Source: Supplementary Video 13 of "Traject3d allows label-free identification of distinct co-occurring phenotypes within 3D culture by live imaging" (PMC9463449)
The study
The authors grow PC3 human prostate cancer cells and derived sublines from single cells on a thin matrix layer, in medium with 2% Matrigel. Phase-contrast images are taken hourly with a 10x objective. Software outlines and tracks each object, assigns it at each time point to one of sixteen lettered states (A-P) from size, shape and movement, and groups similar state sequences into 23 'trajectories'.

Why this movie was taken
It animates Trajectory 13; each trajectory has one such movie. No fluorescent marker is used. Panels, left to right: state motif (letter height = proportion of objects in that state, in 12-hour intervals) with a clock in hours; a PCA map of states, drawn as coloured outlines, where lines are transitions between states, circles are staying in a state, and grey level is proportion (2-100); phase image of one computationally chosen representative spheroid, outline colour giving its state; a plot of Area, Displacement and DistanceTraveled against frame number. Clock 1 to 96 hrs, 96 frames. No scale bar; the representative's subline and treatment are not given.

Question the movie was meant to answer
Which states do objects in this trajectory occupy over time, and how do the representative's appearance, size and movement behave?

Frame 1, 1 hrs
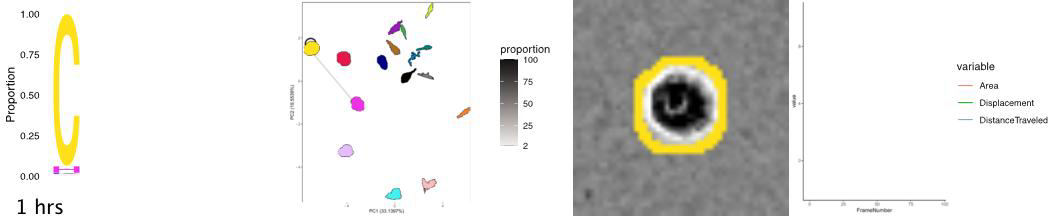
A prostate cancer cell sits rounded on its matrix bed, and the experiment asks what it and its descendants will do over four days. PC3 is a line from a bone metastasis. In laminin-rich Matrigel, such cells can bind matrix through integrins and adhere to each other through cadherins. Depending on how adhesion, actomyosin contractility and Rac- or Rho-driven actin balance, they can stay round, divide into a cohesive spheroid, or elongate and invade. Size, shape and movement are therefore indirect readouts of growth, cytoskeletal organisation and motility; nothing here reports a molecule directly.

At the start, this trajectory is almost uniform: state C holds nearly all objects in the first 12-hour interval, with a small minority in one other compact state, linked to C by a faint transition line. The representative is in C too. It has a smooth, near-circular edge, a strong phase halo and no visible protrusions, as expected of a thick body held round by cortical tension and not yet spread. It is probably a single cell or very small cluster, though without a scale bar I can't tell. The curved structure inside could be a nuclear or cell boundary, or simply phase optics. Growth and movement cannot be judged yet, because the measurement plot is still empty.

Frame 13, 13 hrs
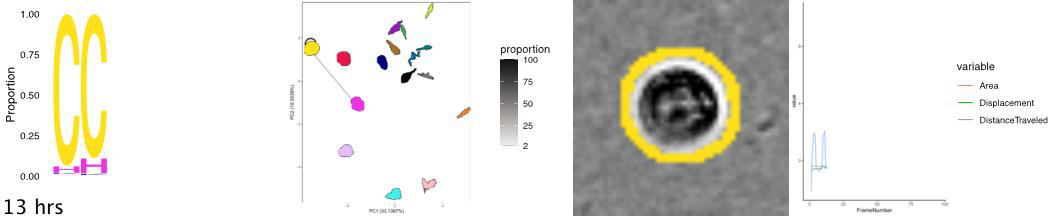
The representative broadens while staying compact, so it seems to settle and gain mass without invading. Its dark body is more than a third wider than at 1 hour, and about two thirds of the gain in area comes by 7 hours, with a dip near 10 to 11. If the body stayed spherical, its volume would have more than doubled in 12 hours, which is fast for growth alone. Flattening as integrins engage the matrix, or swelling, probably contributes. The internal pattern changes at nearly every hour, which could mean a cell or cells turning, organelles shifting or phase optics; no division is resolved and the body never splits into lobes, so a single cell is quite possible. Small irregularities at the edge come and go, perhaps blebs or failed protrusions, and none becomes an extension.

DistanceTraveled spikes near 3 and 11 hours, but the cell keeps nearly the same distance from a speck lying beside it on the matrix. The same spikes occur at the same hours in other trajectories of this study, including one whose object barely changes. A shared stage or registration shift therefore explains them better than bursts of migration. Across the trajectory, C still dominates the second interval, while H becomes slightly commoner.

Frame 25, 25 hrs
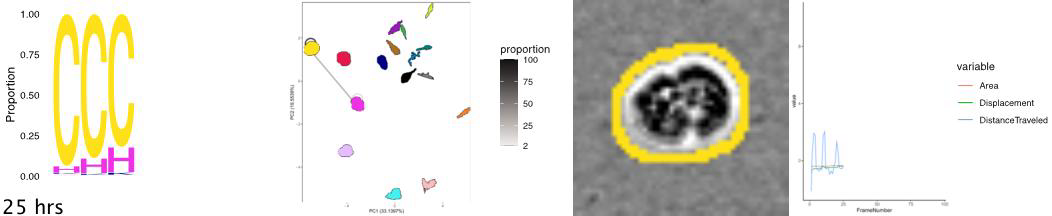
The representative turns from one round body into a pair of similar cells, and 20 to 22 hours is the best candidate for a first division. It is round to 16 hours, oval with a flank cleft at 17 to 19, and round and compact again at 20. At 21 a cleft bites into one flank, and by 22 facing notches separate two similar halves that stay joined in the middle. Each half is about the size expected if the 20-hour body's volume were halved. Mitotic cells usually round up through cortical actomyosin tension before cytokinesis, which fits this order, though no spindle or furrow is resolved. The alternative is a split at about 16 to 17 hours, with the pair seen end-on at 20.

The halves close into a smooth oval at 23 and show two lobes again at 24 to 25, so the cells probably remain attached. Their shared axis swings between 21 and 25 hours, perhaps because the pair turns as a unit.

The visit to H lasts only the 23-hour frame, when the outline has a spur touching a neighbouring speck, while the longer doublet at 22 is still called C. It is therefore weak evidence of a shape change. The DistanceTraveled spike at 20 also occurs at that hour in other trajectories of this study, which points to a shared imaging shift. Across the trajectory, H rises to about a sixth, yet C still dominates.

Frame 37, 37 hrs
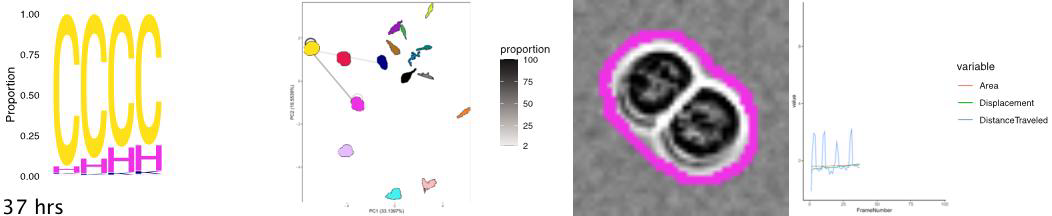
The pair stays together, and by 37 hours both of its cells have rounded up side by side. Two lobes with a waist are visible through much of 26 to 36 hours, with bright bands crossing the interior at 29 to 31, probably cell contacts. At 35 the body looks smooth and round, most simply the pair seen end-on or tightly compacted. At 36 two lobes return with several ringed dark spots, possibly nuclei. An hour later two similar, nearly perfect spheres meet at a straight, bright interface.

Each sphere is a little wider than the halves were at 22 hours, as expected of two cells that have grown since separating. Both may now be rounding for mitosis, when cortical tension rises and contacts shrink. Contacts could also simply have loosened. A division between 35 and 37 cannot be excluded, because the spheres are only slightly larger than halves of the 35-hour body would be. However, the lobes present before then make two existing cells the simpler reading.

The lengthened doublet is classed as H, so here H reflects cell arrangement rather than invasion. DistanceTraveled peaks near 31, an hour shared with other trajectories, so it probably reports an imaging shift. Across the trajectory, H stays near a sixth, and a faint transition line now runs from C to the state marked K.

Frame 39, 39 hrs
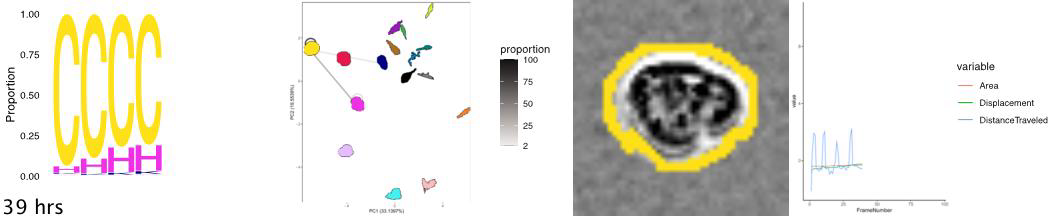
The two round cells give way within an hour to three or four smaller rounded lobes, most simply because one or both have divided. At 38 hours one small sphere sits to one side, a second lobe hangs at the opposite end, and the broader middle may hold two more. The lobes are roughly the size expected of daughters, while the total dark area falls only slightly. No furrow or chromosomes are resolved, and a cell hidden beneath another could have slipped into view, so the count remains provisional.

By 39 the lobes have merged into a broad oval with a single notch, and the state returns from H to C. The dark area stays about the same, so this is compaction rather than growth or loss. Cells leaving mitosis usually soften, flatten and widen their contacts, which would close the bright gaps; fusion is not shown. PC3 cells are reported to lack alpha-catenin yet still migrate in Matrigel as clusters that depend on N-cadherin (PMC3554680). Cadherin contacts could thus hold this group together, but probably loosely.

DistanceTraveled does not spike, so the remodelling happens in place, and the population pattern is unchanged.

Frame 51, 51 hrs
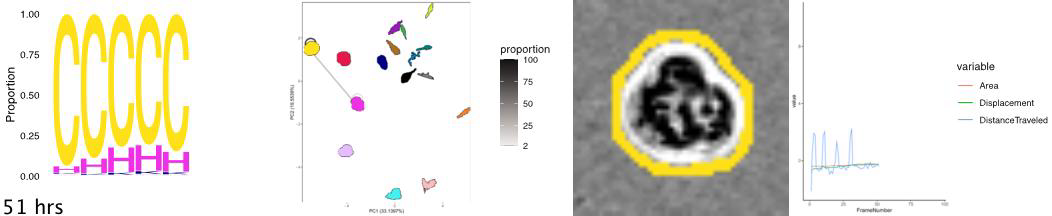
The representative now behaves as a small cluster, probably of four or more cells, that repeatedly loosens and tightens without coming apart. One cell or lobe caps the body behind a bright band at 41 hours. By 45 the cluster has opened into about four lobes, one set off by a straight bright boundary, and it is still lobed at 46. It stretches into a notched oval at 48, rounds into a smooth, nearly circular body at 50, and by 51 bulges as three rounded lobes. The boundaries' return argues against fusion and shows that the 39-hour compaction was reversible. Actomyosin tension rounding each cell probably competes with adhesion spreading the contacts. Turning of the cluster, or a further division, could also contribute, but no mitosis is resolved.

The dark area peaks at 45 to 47 hours and by 51 is no larger than at 39, so net growth is slow over this interval and part of the swing is posture. DistanceTraveled stays low: the cells rearrange in place. The object enters H only at 48, when it is most elongated, and is C at every other hour, so C hides most of this remodelling. Across the trajectory H slips slightly, while C still dominates.

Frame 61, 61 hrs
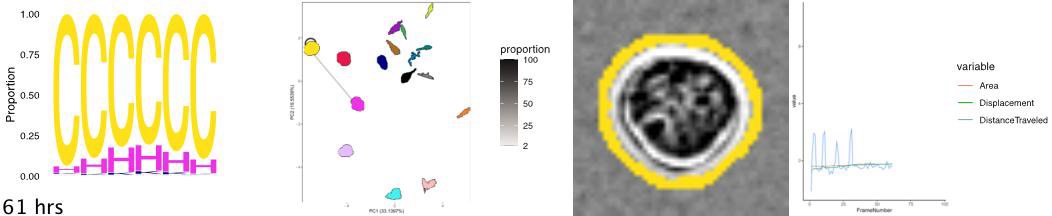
The cluster keeps remodelling and then draws its lobes into one smooth, nearly circular body by 61 hours, much as it did briefly at 50. The notches between lobes shift around its edge from 53 to 57 hours, largely fill at 58, reopen at 59 and are gone at 61. Shifting notches suggest that cells slide past one another or the whole body turns, but hourly images cannot follow individual cells. Wider cell contacts with tension around the outer edge would probably produce the final rounding.

The dark cell area is now about 30% larger than at 51, unlike the earlier compaction, so some growth or added cells is likely, although flattening could contribute and no division is resolved. Small dark spots with bright surrounds may be nuclei or vacuoles.

DistanceTraveled shows no new large spike, and the cluster stays in C. Across the trajectory H falls to roughly a tenth in the sixth interval; this is a modest fluctuation around a dominant C and does not by itself show a lasting shift.

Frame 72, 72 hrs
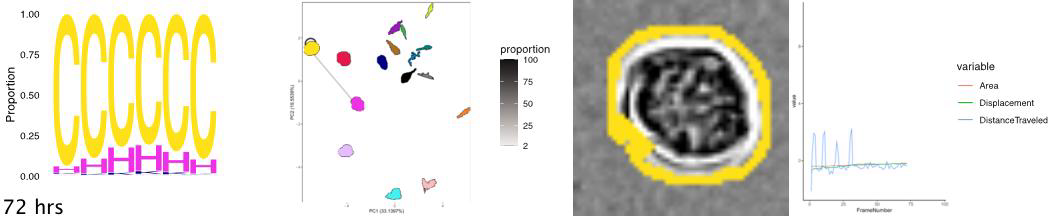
The cluster briefly loosens again, then rounds up and spreads back into a broad, compact body, so the smooth rounding at 61 hours was another passing phase. By 63 hours a rounded cell or lobe caps the body above facing notches. The notches have largely closed by 65, and by 67 the body is narrower, with a thicker halo, before its dark area grows by about a third within an hour. Growth cannot act that fast. More likely the cells contract upward and then relax against the matrix, or a flattened cluster turns; rounding for division is possible, but none is resolved.

Projected area therefore partly reflects posture, yet a lasting gain lies beneath the swings. Through 67 hours the body keeps most of the area reached at 61, and after 68 it stays broader, ending about a fifth larger at 72. That is consistent with growth continuing while the shape fluctuates. Its finer internal mosaic by 70 to 72 may mean more, smaller cells overlapping in depth, but they cannot be counted.

DistanceTraveled stays low and the cluster remains in C, so it remodels without migrating or invading. The population display adds no new interval.

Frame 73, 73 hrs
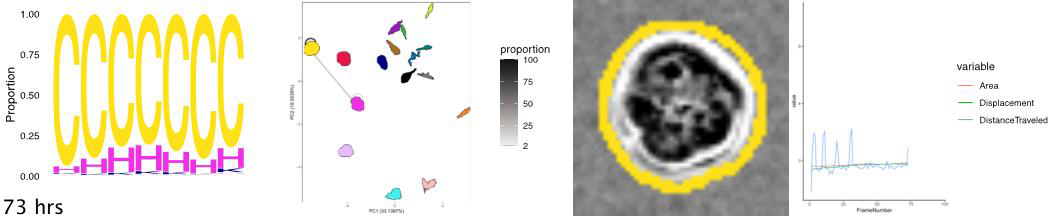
The cluster loosens again within an hour. Its broad, smooth body becomes several bulging lobes, with a notch on one flank and a shallower one opposite, while the dark cell area stays about the same. This is too fast for growth. More likely the cells round up individually under cortical tension, or the body turns and shows another side. A dark spot ringed by a paler zone appears in one lobe; it could be a nucleus, vacuole, or rounded or dying cell, and one time point cannot decide.

DistanceTraveled rises for the first time since about 31 hours, but less than in the early spikes. The same rise occurs at this hour in other trajectories of this study, so it probably comes from a shared stage or registration shift and says little about this cluster's motility.

Across the trajectory, H recovers to about an eighth in the new seventh interval, with a trace of K beside it. Together the minority states hold nearly a fifth of objects, while C still dominates and includes this lobed cluster.

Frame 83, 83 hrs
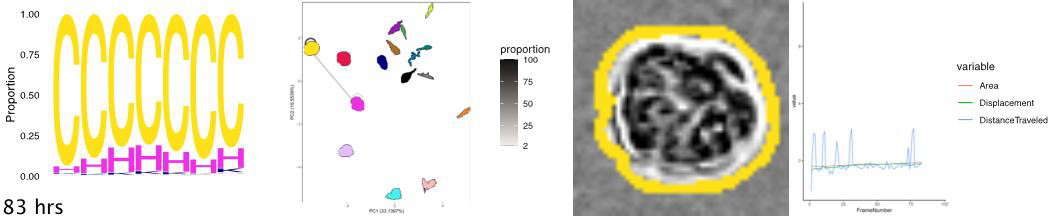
The cluster goes through another cycle of tightening and loosening, ending broader and with its cells more distinct. The lobes of 73 hours shrink back at 74 and merge by 75, when the dark area rises by over a quarter in an hour. A rounded cell stands out beside a notch at 77, and a notch or shallow indentation marks one shoulder at 78 to 80. By 81 the body is somewhat smaller, with a thick halo, as if the cells had drawn up into a taller mound. Two hours later it is broad again, and bright curved boundaries set off several rounded compartments, probably cells whose contacts have relaxed. These swings are too fast for growth. Still, from 75 onward the area does not fall back to the 74-hour value, so some gain in mass probably lies beneath them. A dark sliver beyond a bright band at the edge may be a bleb or thin cell margin; no invasive extension forms.

Similar ringed dark spots recur at 75 and 81, favouring nuclei or vacuoles over the single dying cell I considered at 73.

DistanceTraveled jumps near 76 to 77 hours and has subsided by 78. The jump occurs at the same hours in other trajectories, so a shared imaging shift fits better than migration. The cluster stays in C, and the population pattern is unchanged.

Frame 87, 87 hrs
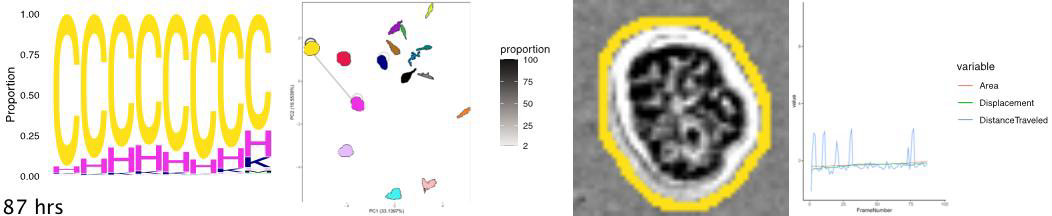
The cluster tightens and then bulges again, so the distinct compartments of 83 hours were another temporary arrangement. Within an hour the bright boundaries between cells and the dark sliver at the edge are gone. By 85 to 86 the body is a slightly smaller mound in a thick halo, probably because the cells pull together and pile up. At 87 it lengthens into an oval, with a notch on one flank between rounded lobes. Cells loosening their contacts, or the body turning, would explain so quick a change better than growth. A ringed dark spot returns in one lobe, again probably a nucleus or vacuole. DistanceTraveled stays low and the cluster remains in C, so this is remodelling in place.

The population changes more. In the new eighth interval C falls to about 70%, H holds about a sixth, and state K rises to roughly 7%. In the movie of another trajectory of this study, Supplementary Video 14, the object is called K when two touching spheroids are outlined as one, and it stays K as they join and spread. Some objects here may likewise be meeting neighbours as they grow, but this representative has no such contact.

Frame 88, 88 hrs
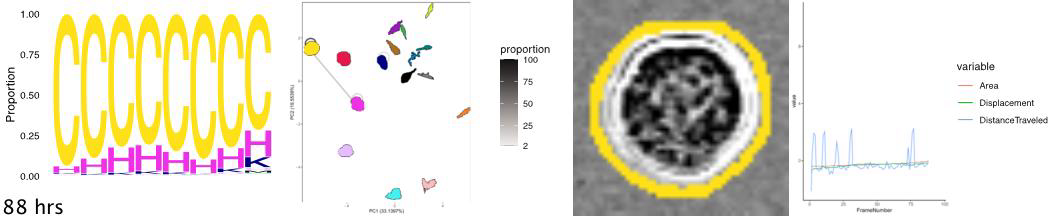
The cluster pulls its lobes back into one nearly circular body within an hour, reversing the lengthening seen at 87 hours. The notch on its flank closes, and the long axis shortens while the body widens slightly across it. The dark cell area stays roughly the same, so the cells are redistributing rather than growing or being lost. Tension around the outer cell edges, together with widening cell contacts, would probably smooth the outline in this way. An oval body turning to show a rounder face is also possible.

Inside, the large ringed dark spot is no longer recognisable and a finer mosaic replaces it, with one oblique bright band that may be a cell boundary. A nucleus or vacuole could have moved out of focus or under another cell, so the spot's identity remains open. No division is resolved.

DistanceTraveled stays low, the cluster remains in C, and the population pattern is unchanged: this is another reshaping in place, without invasion.

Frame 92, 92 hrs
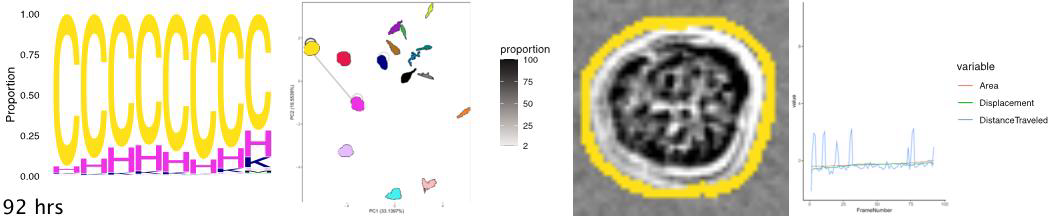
The cluster pushes out a lobe, takes it back, bulges elsewhere and then spreads, so the roundness at 88 hours lasted under an hour. At 89 hours one cell or lobe protrudes beside a notch. By 90 the body is compact again, with a bright seam running to a small edge notch, and at 91 a blunt lobe swells from a different shoulder. One cell could be travelling around the surface, the whole body could be turning, or different cells could be bulging in turn; hourly images cannot separate these.

By 92 the dark cell area is about an eighth larger than an hour before and its halo less uniform, while branching bright lines cross the interior, probably contacts between several cells. Most of this widening comes within the last hour, suggesting that the mound relaxes and flattens over slower growth. No division is resolved.

DistanceTraveled rises at 92, below the tallest earlier spikes. A rise at this hour also appears in other trajectories, though more weakly in some, so it is not good evidence that this cluster has moved. The cluster stays in C, and the population pattern is unchanged.

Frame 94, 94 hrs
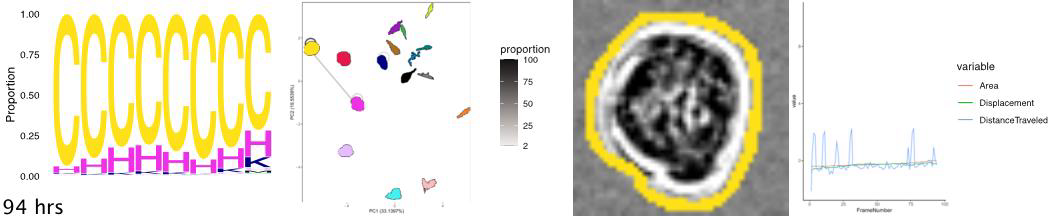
The cluster holds its broad, spread form for about an hour, then narrows and pushes out a blunt lobe by 94 hours. At 93 it is a smooth oval about as large as before. An hour later its long axis runs roughly across the earlier one, and a notch separates one protruding cell or lobe from the main body. One cell could be rounding up or being squeezed outward while its neighbours contract, or the whole oval could be turning to show another side. The lobe is broad and rounded, with no thin invasive process.

The branching bright lines of 92 hours are already replaced by a few central bright spots at 93, so my reading of them as cell contacts is less secure. A ringed dark spot reappears at 94, again possibly a nucleus or vacuole; no division is resolved.

DistanceTraveled falls back after 92, which argues against the start of sustained migration. The cluster stays in C, and the population pattern is unchanged.

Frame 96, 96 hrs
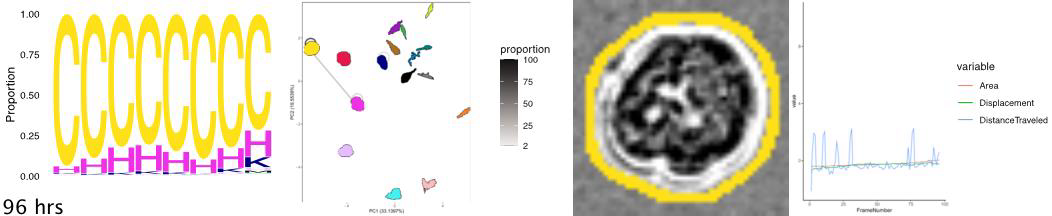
The cluster draws in its blunt lobe and then spreads again, ending four days compact and cohesive. At 95 hours the body is rounder, with only a small bulge left where the lobe was. By 96 its dark area is broader, and shallow scallops along one side suggest several cells bulging at a shared edge. Relaxation or flattening of the mound explains so rapid a widening better than growth. Growth is plain over the longer run: the dark body is now about two and a half times as wide as at 1 hour and covers about six times the area, having nearly doubled in area since 61 hours. Flattening may account for part of this, but the steady gain across days points to repeated cell growth and division. The plotted Area line rises far less, because its scale compresses or averages the change.

A bright central spot at 95 becomes a branched bright patch with separate spots at 96. These could be gaps where cells meet, or phase light focused by overlapping rounded cells; one hour is too brief to call it a lumen. No division is resolved.

DistanceTraveled rises moderately in the last hour, without sustained migration. The representative ends in C, as do most objects, while H and K remain minorities: over this trajectory, cells mostly remodel in place rather than invade.

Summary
PC3 cells on thin matrix balance growth and division, contractile tension, and adhesion to neighbours and matrix. In this trajectory that balance probably favours compact, growing bodies over elongated, migrating cells, though no molecule is reported. The representative starts as a small, round body, probably one cell, and broadens by 13 hours. It is round at 20 and a doublet at 22, the best candidate for a first division. The pair stays joined, appears as two crisp spheres at 37, and gives three or four smaller lobes at 38, most simply a second round of division. From then on it behaves as a cluster of several cells that repeatedly loosens, bulges and rounds up, with smooth phases at 50, 61 and 88 and a broad, scalloped form at 96. These swings, often within an hour, are too fast for growth and suggest contraction, contact changes or turning. Beneath them the dark body ends about two and a half times as wide, with six times the area, so growth is substantial, although flattening may contribute and late cells cannot be counted. No sustained invasive extension appears.

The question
The movie answers clearly for states and partly for behaviour. C dominates every interval, falling from nearly all objects in the first to about 70% in the eighth. H varies from about 5% to a sixth, and K reaches roughly 7% late; the C–H link is the most persistent transition. The representative is almost always C, visiting H only at 23, 37 to 38 and 48 hours. It enlarges yet stays compact. It also stays put: while a speck beside it can be followed, to about 87 hours, it keeps within about a third of its starting width of its original position. DistanceTraveled spikes near 3, 11, 20, 31, 73, 77 and 92 hours, but spikes recur at those hours in the movies of other trajectories, so they do not show that these cells moved. The plotted Area line rises only slightly and understates the enlargement seen in the images. One object cannot show the trajectory's variability.

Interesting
First, the cluster repeatedly tightens and loosens while remaining mostly in C. Opposed contractility and adhesion, or whole-body rotation, could cause this. I am confident of the shape changes, not the cause. Imaging every few minutes in 3D with nuclear and membrane labels, with and without a ROCK or myosin inhibitor, would separate these.

Second, the best candidate divisions come about 16 hours apart, and both cells of the pair seem to round together at 37. Size supports this: the 22-hour halves match half the 20-hour volume, and the 38-hour lobes are much smaller than the 37-hour spheres. Cells hidden or seen end-on could mimic it. A nuclear label imaged every 10 minutes would decide.

Third, K emerges late as C declines. In Supplementary Video 14, K is assigned when two touching spheroids are outlined as one and then join and spread. Contact between growing neighbours is therefore a good candidate here too, but this representative never shows it. Checking the objects that enter K for neighbours, and varying seeding density, would test this.

